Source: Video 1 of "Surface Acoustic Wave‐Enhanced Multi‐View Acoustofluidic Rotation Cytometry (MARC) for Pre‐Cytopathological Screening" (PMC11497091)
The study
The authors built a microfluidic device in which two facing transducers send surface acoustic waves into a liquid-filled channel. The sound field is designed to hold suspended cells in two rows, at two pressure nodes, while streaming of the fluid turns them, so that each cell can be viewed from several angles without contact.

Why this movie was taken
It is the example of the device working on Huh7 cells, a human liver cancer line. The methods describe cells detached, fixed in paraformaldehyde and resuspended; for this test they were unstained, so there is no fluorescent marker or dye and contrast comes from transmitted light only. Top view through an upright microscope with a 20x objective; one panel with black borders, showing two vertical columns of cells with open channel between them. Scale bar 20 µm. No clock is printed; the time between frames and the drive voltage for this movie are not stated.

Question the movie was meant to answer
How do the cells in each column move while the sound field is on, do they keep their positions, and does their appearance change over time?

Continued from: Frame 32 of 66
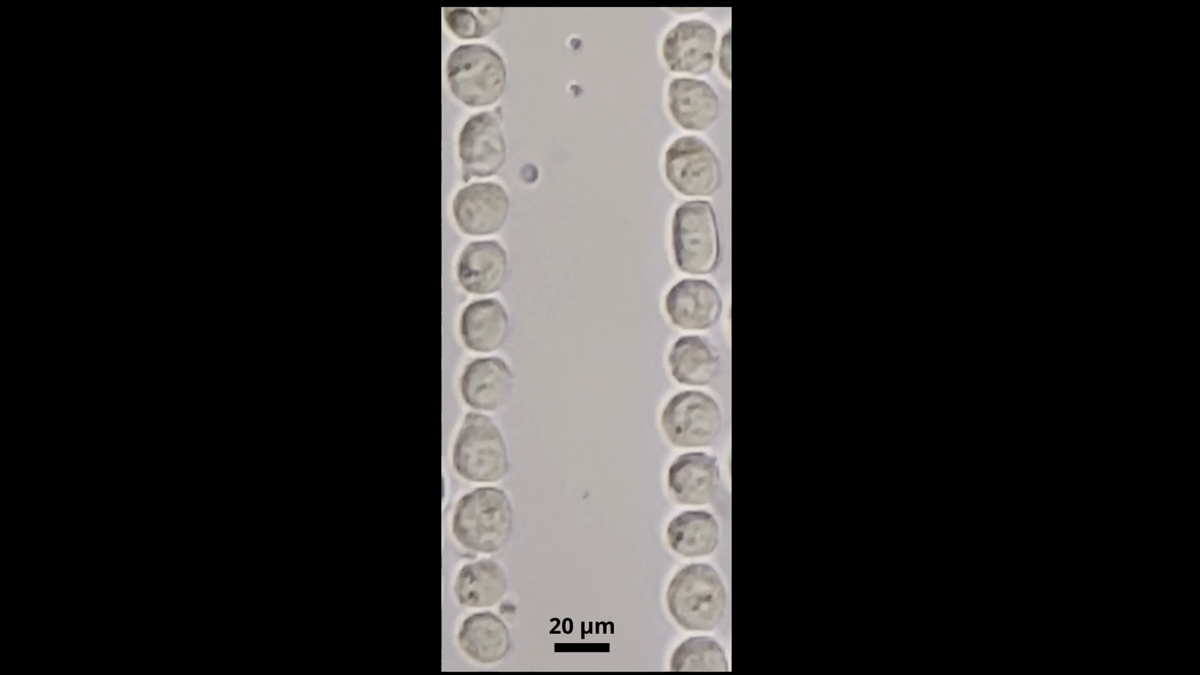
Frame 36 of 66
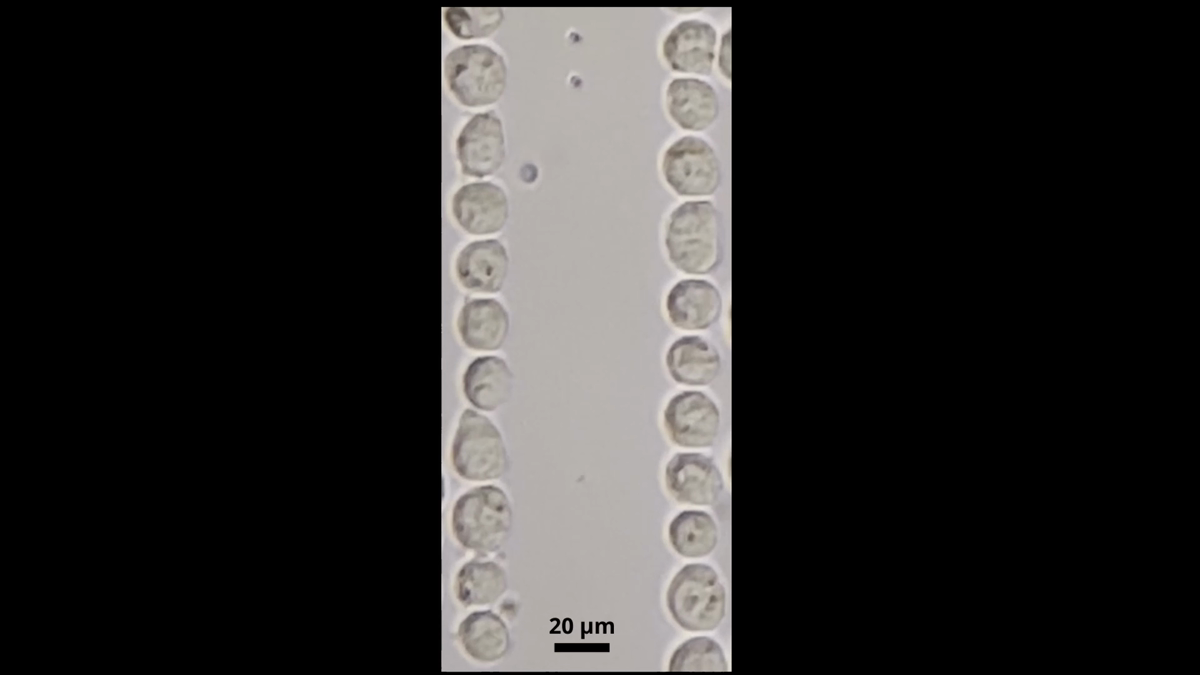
Streaming has now taken several cells of the half-moon cell's file through a full turn. Four or five cells above and including its near neighbours show almost the same interiors as in frame 1: two cells up, for instance, the two dark granules again flank the pale, probably nuclear region. Their turn therefore takes about 35–36 frames, and the return of the same pattern fits rigid, cross-linked cells.

Opposite, the elongated cell passes edge-on. Its channel-facing dark rim fades first and the opposite rim more gradually, as the cell widens from about 16–17 to 18–19 µm without lengthening. Crosswise streaks in its interior come into view, probably fixed internal structure seen through the broader face. The same order followed the edge-on view of frames 9–10, which strengthens the half-turn estimate of about 22 frames.

In the cell above it, two probable nucleoli move about 2.5–3 µm away from the channel, mostly early, while the cap stays put. The smallest cell's dark body moves about 4 µm from the channel side to the centre, late in the interval, so it is probably returning on the other face.

The cells hold position, as three small particles drift 2–6 µm.

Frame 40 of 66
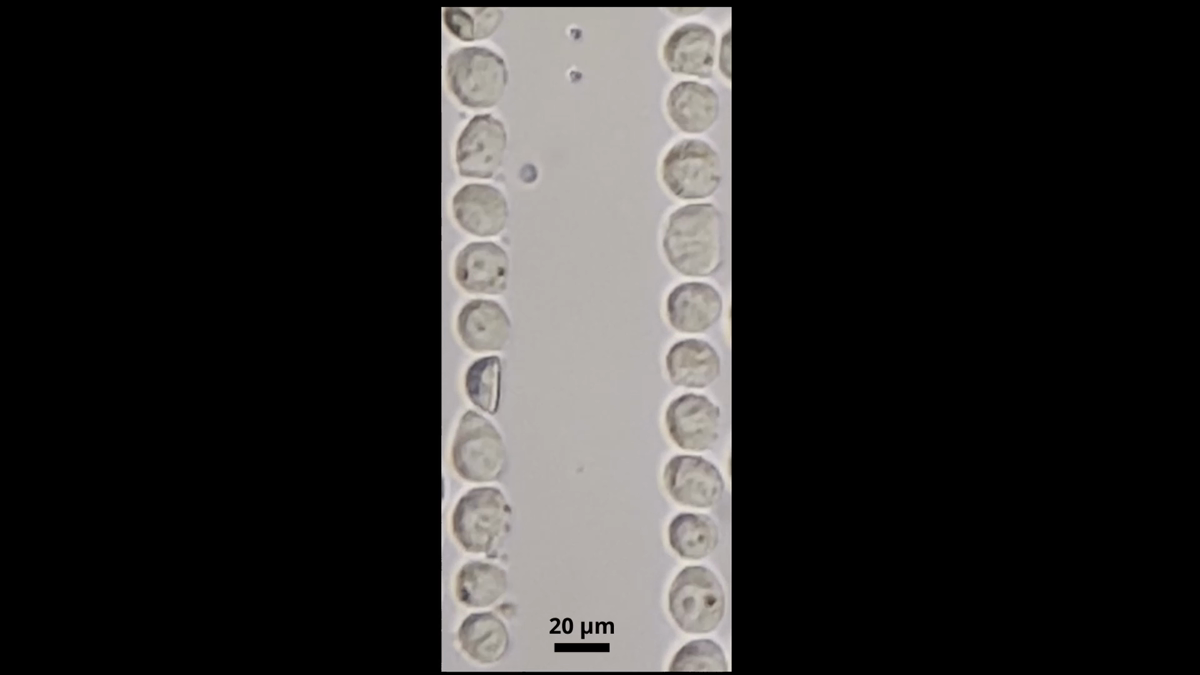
Streaming brings the half-moon cell back to the view of frame 1. The cell narrows from about 17 to 13 µm, mostly in the last two frames, while its length stays near 20–21 µm. A straight, bright, dark-edged face ends up along the channel side as the dark crescent on the other side deepens. The flat face lay on this side in frames 1–2 and on the opposite side near frame 19, so the cell has made one full turn in about 38 frames, with half-turns of roughly 18 and 21 frames. A cross-linked cell couldn't collapse and reinflate this way repeatedly, so rotation remains the best reading.

Two cells up, one dark body moves about 4 µm toward the channel while its partner at the opposite edge barely shifts, widening the pair from 9 to 13 µm around a pale, probably nuclear region whose grey spot becomes clearer. The same bodies separated this way just after frame 1. Near frame 23 the body away from the channel moved outward instead, probably seen from the opposite face.

Across the channel, the elongated cell broadens to about 21 µm without lengthening. Both files hold position within about 1 µm, while small particles drift 1–3 µm.

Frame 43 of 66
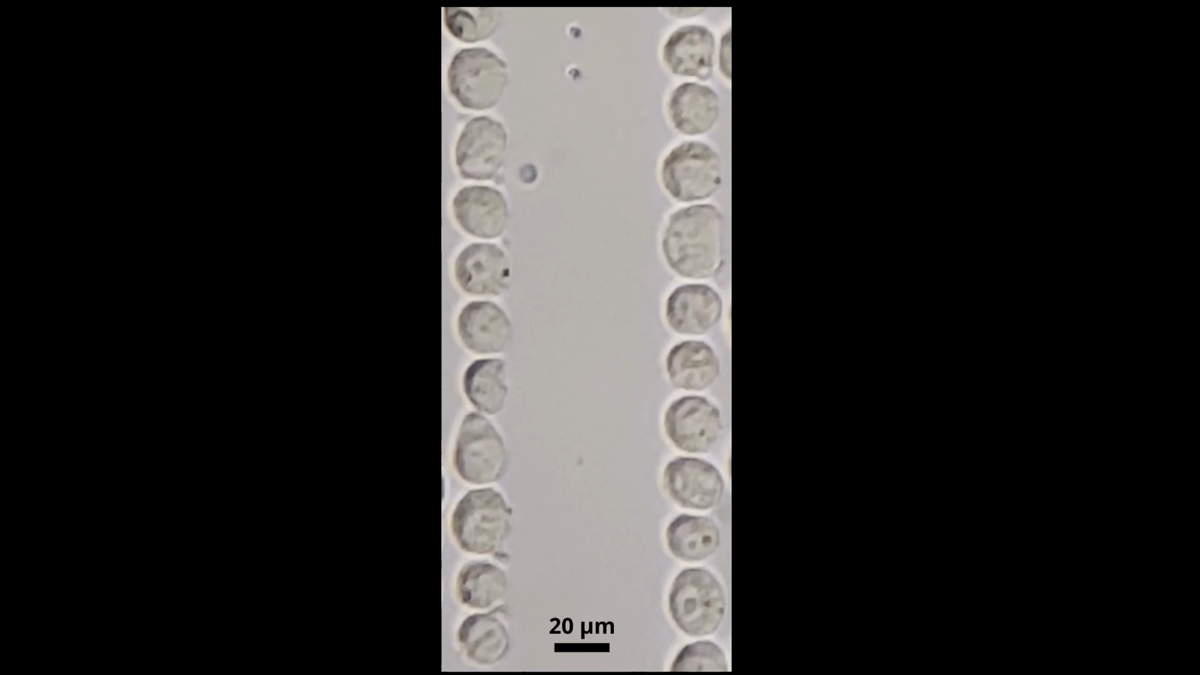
Streaming tips the half-moon cell's flat face out of profile. The straight, bright, dark-edged border is lost almost at once, then the cell widens steadily from about 13 to 16 µm while its length stays near 20 µm. Its channel-facing edge becomes ragged and notched, and its dark crescent thins on the far side. A torn or collapsed, fixed cell would show such an irregular surface once tilted. The sequence repeats frames 2–4 about 39 frames later, while near frame 20 the flat face lay on the far side. That difference supports a full turn of about 38 frames.

Two cells up, the dark body nearest the channel shifts about 2 µm to the very edge. Across the channel, the smallest cell's dark, possibly nucleolar spot moves steadily about 2–3 µm away from the channel. In the larger cell below, a dark body fades almost in place, probably by changing depth.

The cells hold position within about a micrometre. The smallest channel particle drifts nearly 3 µm.

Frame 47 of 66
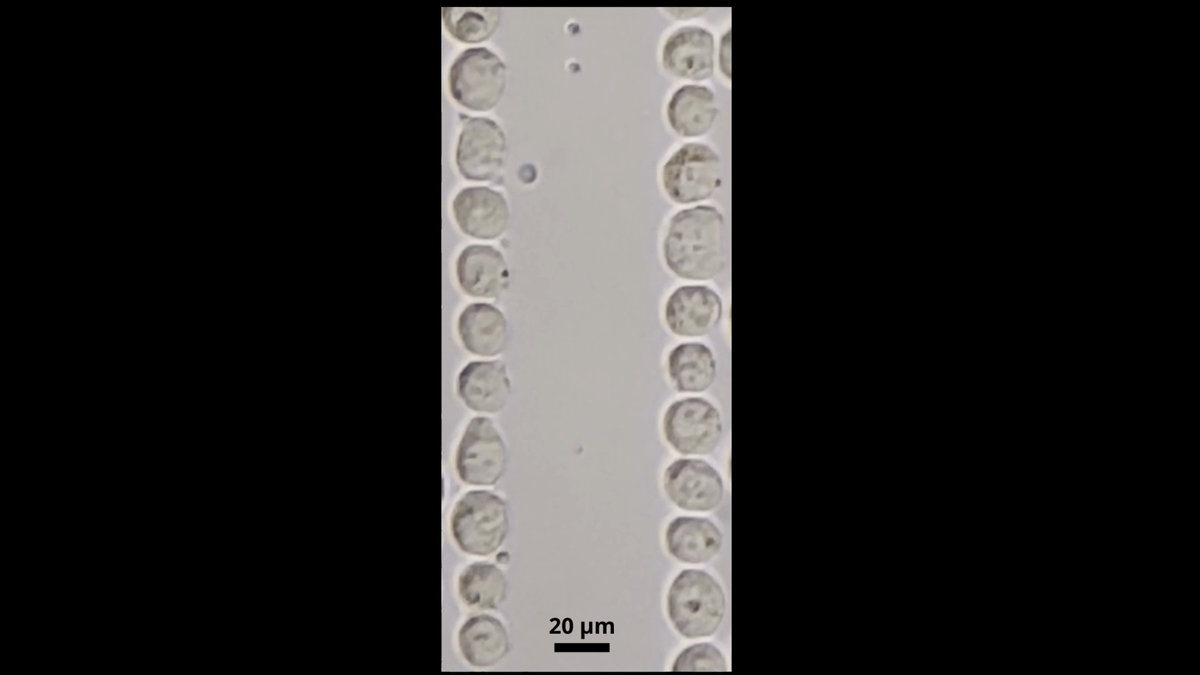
The turning cells now show their nuclei from new sides. Just below the half-moon cell, a pear-shaped cell brings two probable nucleoli into clear view in its pale nuclear region. They sharpen early, then separate steadily from about 4.5 to 6.5 µm, while the dark, probably organelle-rich cap stays at its tapered end. Fixed nucleoli can't migrate, so they probably lie at different depths, with the axis running near the cap.

The half-moon cell keeps broadening, from about 15 to 18.5 µm, while its length changes little. Its dark crescent persists on the side away from the channel, as a rigid cell turning face-on predicts. The elongated cell opposite stays near 21 µm, its broadest view, where turning changes width least.

Near the bottom of that file, a large cell's pale patch gives way to a dark central spot, probably partly a focus change as a granule or nucleolus shifts depth.

The cells hold position within about a micrometre; three particles drift 1–4 µm and the largest stays put.

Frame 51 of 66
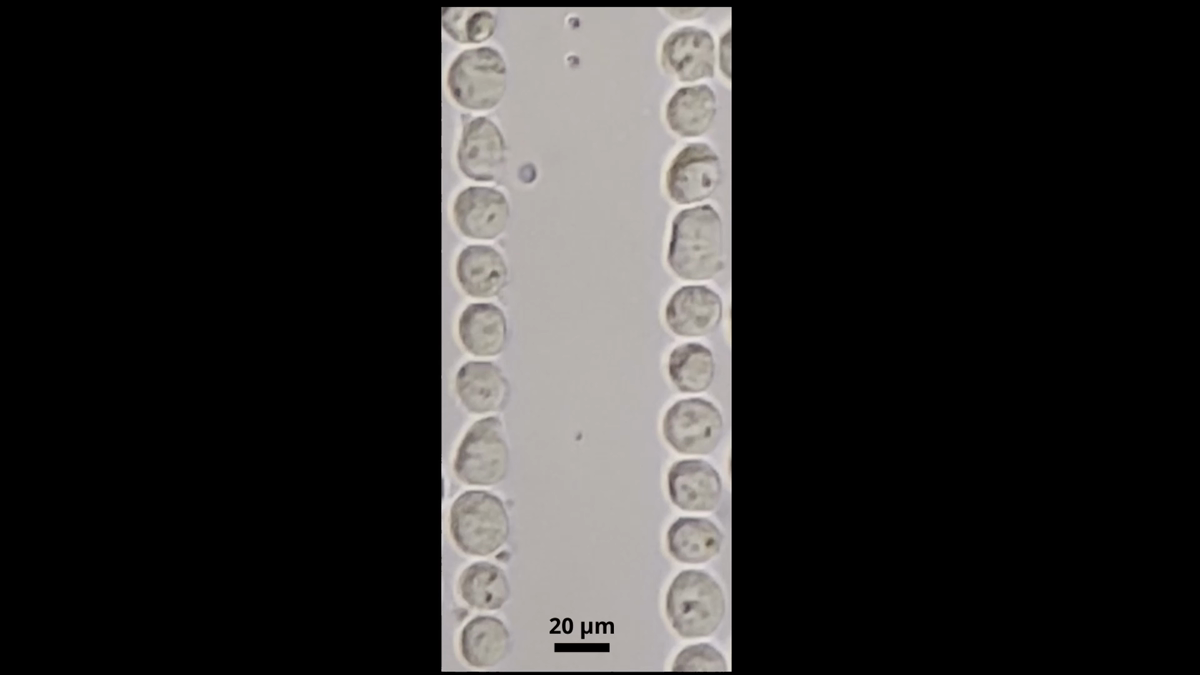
Streaming has brought the elongated cell toward edge-on a third time. Its channel-facing border darkens into a straight line within two frames, and the cell narrows from about 21 to 19 µm while its length stays near 27 µm. The channel-facing border also led at frames 5–7, and the opposite one near frame 28. That alternation fits a flat cell showing its two faces in turn, so a full turn probably takes about 44 frames.

The cell above agrees. Its dark body moves about 4 µm from the outer edge toward the channel, slowly at first and then faster, as a body rounding the edge should. Its cap stays at one end but becomes a sharp-edged band, much as in frames 4–7. Because this body begins at the very outline, it is likelier a granule near or on the surface than a nucleolus.

Both files hold position; three small particles drift 2–5 µm.

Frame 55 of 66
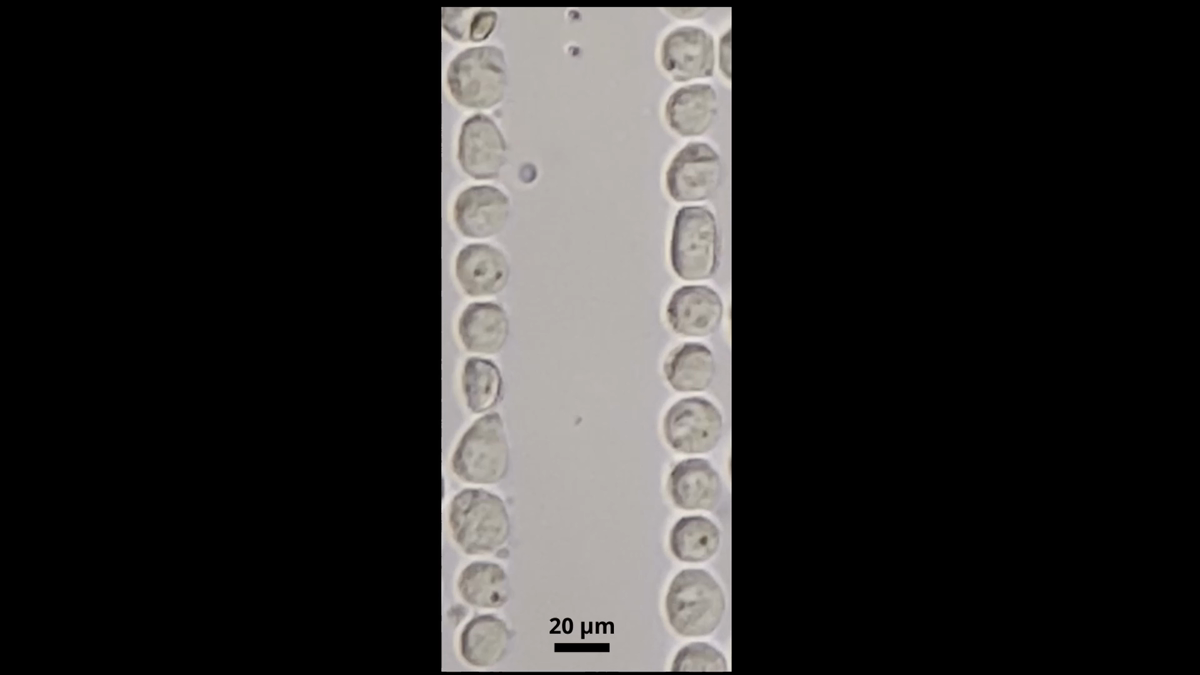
Streaming carries the elongated cell through its third clear edge-on view. It narrows from about 19 to 16 µm by midway, then holds that width, while its length stays near 26–27 µm. A straight dark rim then appears on the side away from the channel, sharpens and starts to fade. Frame 54 looks almost exactly like frame 10, while the edge-on view of frames 31–32 between them showed the rims in the reverse order, as expected for the opposite orientation. A full turn therefore takes about 44 frames.

In the cell above, a dark body moves steadily about 5 µm toward the channel, then fades, probably by changing depth. A fainter spot beside it barely shifts, so they likely lie at different depths or distances from the axis.

The half-moon cell narrows from about 19 to 14 µm as a bright, dark-edged arc grows along its channel side. This is the curved-edge view of frames 16–18, about 37 frames on. It is not the straight-faced view of frame 40, which showed the opposite side.

The cells hold position; three small particles drift 3–6 µm.

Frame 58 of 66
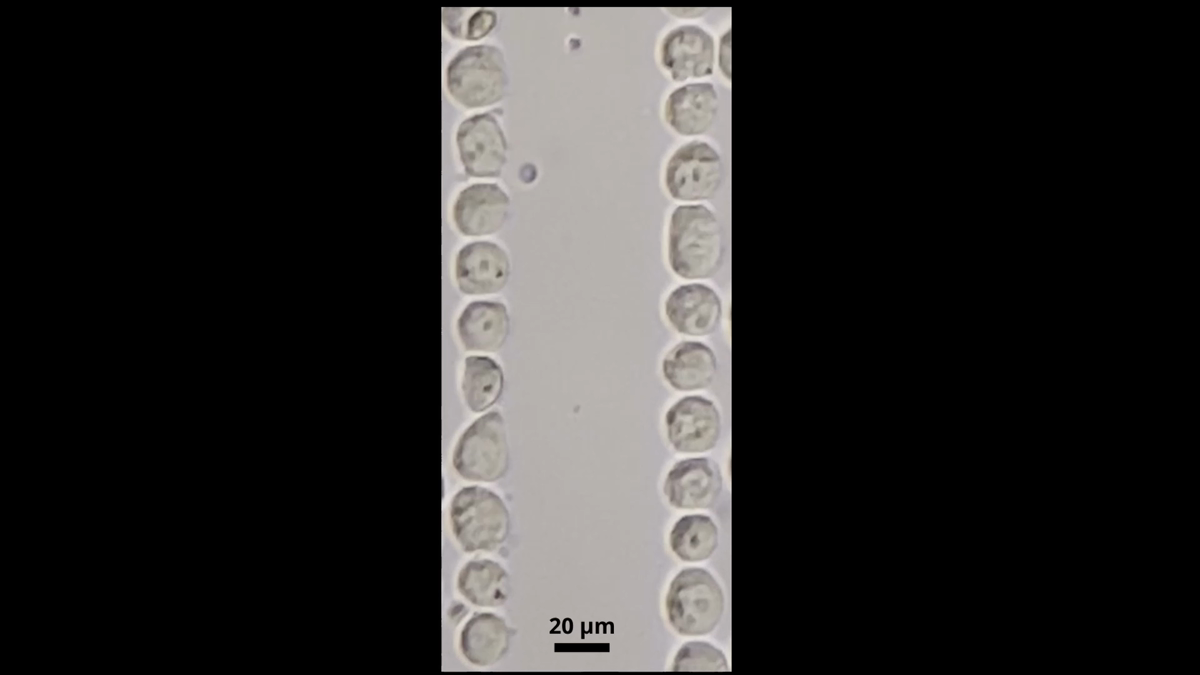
Streaming has turned several cells back to views from more than half the movie ago, giving a better measure of the spin. In the half-moon cell, the border away from the channel becomes a straight, dark-edged face almost at once, then a dark band spreads inward and breaks up as the face tips. Its width dips from about 14.5 to 13 µm and recovers while its length stays near 20 µm.

This repeats frames 18–21, and the cells above also repeat earlier views: one regains its central grey, probably nucleolar spot, and the next shows its dark bodies separating from 8 to 13 µm, fast then slow. Turns of about 35–38 frames fit all three.

Opposite, the elongated cell widens from about 16.5 to 18 µm, and its neighbour again shows paired probable nucleoli, as near frame 13. That fits turns of about 44 frames, so this file spins somewhat more slowly here.

The cells hold position; three small particles drift 2–5 µm.

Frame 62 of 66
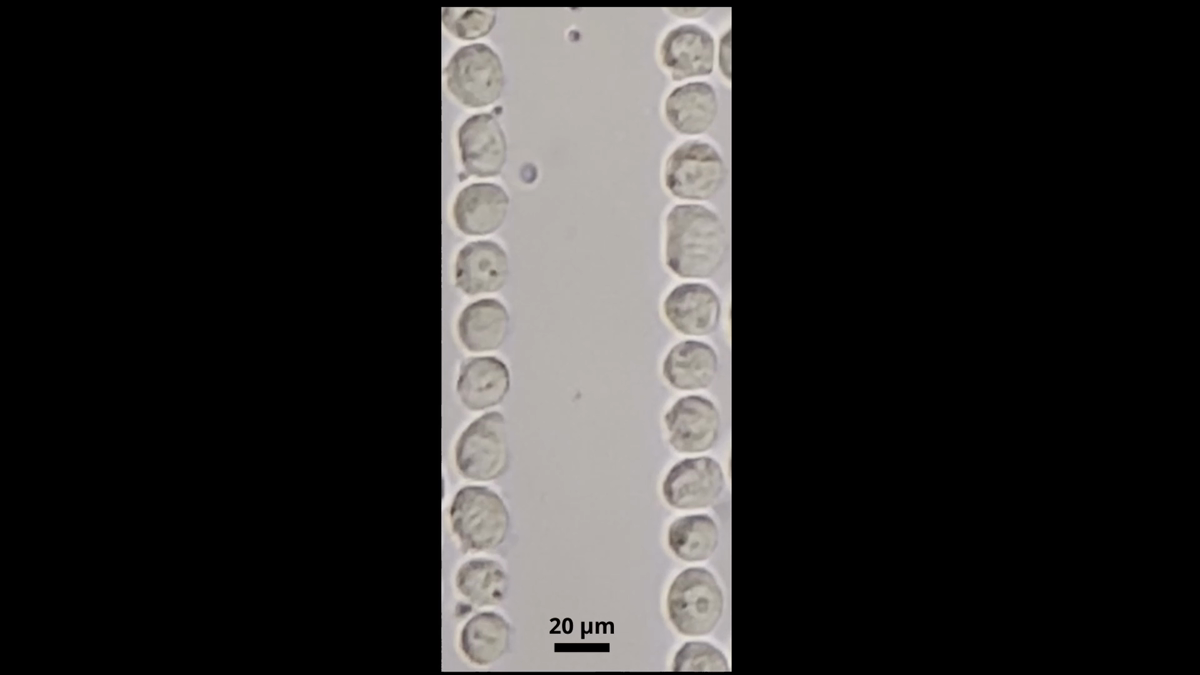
Streaming turns the half-moon cell from near edge-on to its broad face. Its width grows from about 15 to 19 µm, mostly in the first two frames, while its length changes little. Both long edges move outward by about 2 µm while a dark internal body stays within a micrometre, so that body probably lies near the axis. A dark notch forms on the border away from the channel, then smooths as the cell ends almost round. This repeats frames 21–25 and supports a turn of roughly 37–38 frames.

Opposite, the smallest cell's probably nucleolar spot again moves from the centre toward the channel, by 3–4 µm, as in frames 16–20. Its whole interior repeats with it, so a turn takes about 42 frames. The elongated cell broadens to about 21 µm without lengthening, and its neighbour's paired spots fade as the cap's edge sharpens.

The cells hold position; two small particles drift 3–5 µm and the largest stays put.

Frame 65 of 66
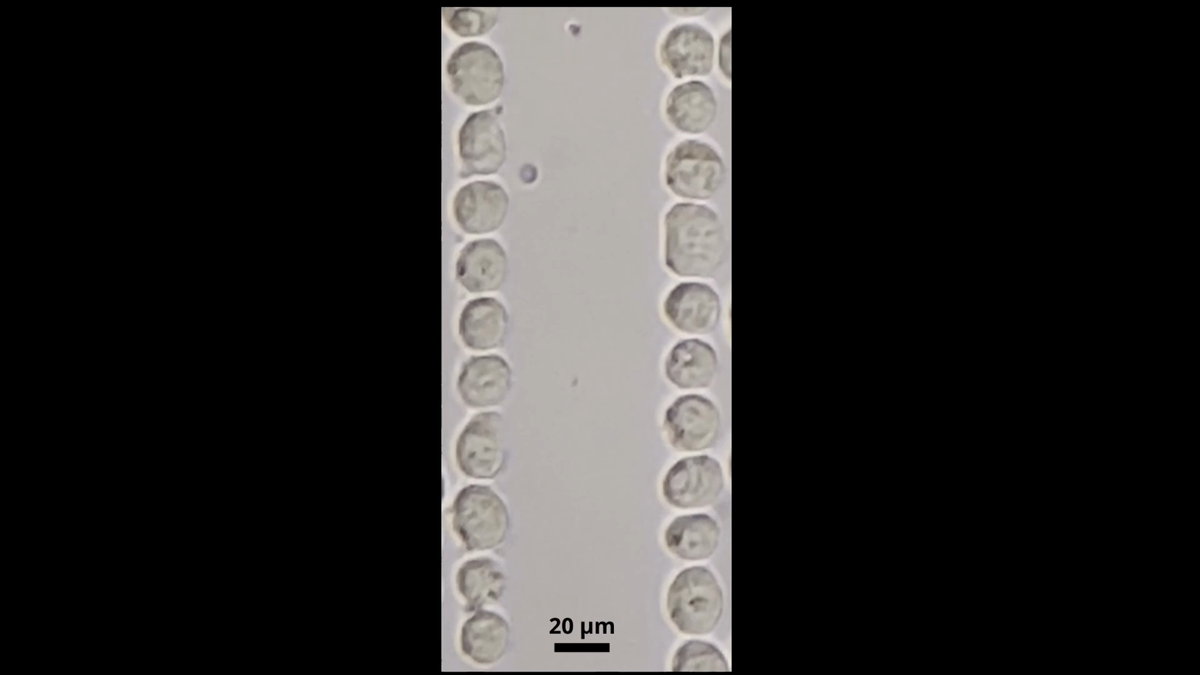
Streaming turns two cells beyond the pear-shaped cell, in the half-moon cell's file, back to views seen about 41 frames ago. The smaller cell's dark granule starts back from the channel-facing side, by about 1.5 µm. The fragment beneath moves about 3 µm toward the channel, mostly late, as a dark streak gathers on the outer edge of the larger cell above. The repeat of frames 21–24 gives a turn of about 41 frames, slower than the half-moon cell in the same file. It also suggests the fragment is stuck to a turning cell rather than carried freely.

The pear-shaped cell's two probable nucleoli reappear about 5.5 µm apart. Paired spots also showed near frames 23–24 and 44–47, roughly half a turn apart each time, so they are probably seen from alternate faces.

Opposite, in the large cell beyond the smallest one, a dark spot moves about 4–5 µm inward while a ring-like body shifts about 2 µm toward it, until they overlap. They probably lie at different depths, so the central spot near frame 47 may also have been an overlap.

The cells stay within about a micrometre while two small particles drift 2–5 µm.

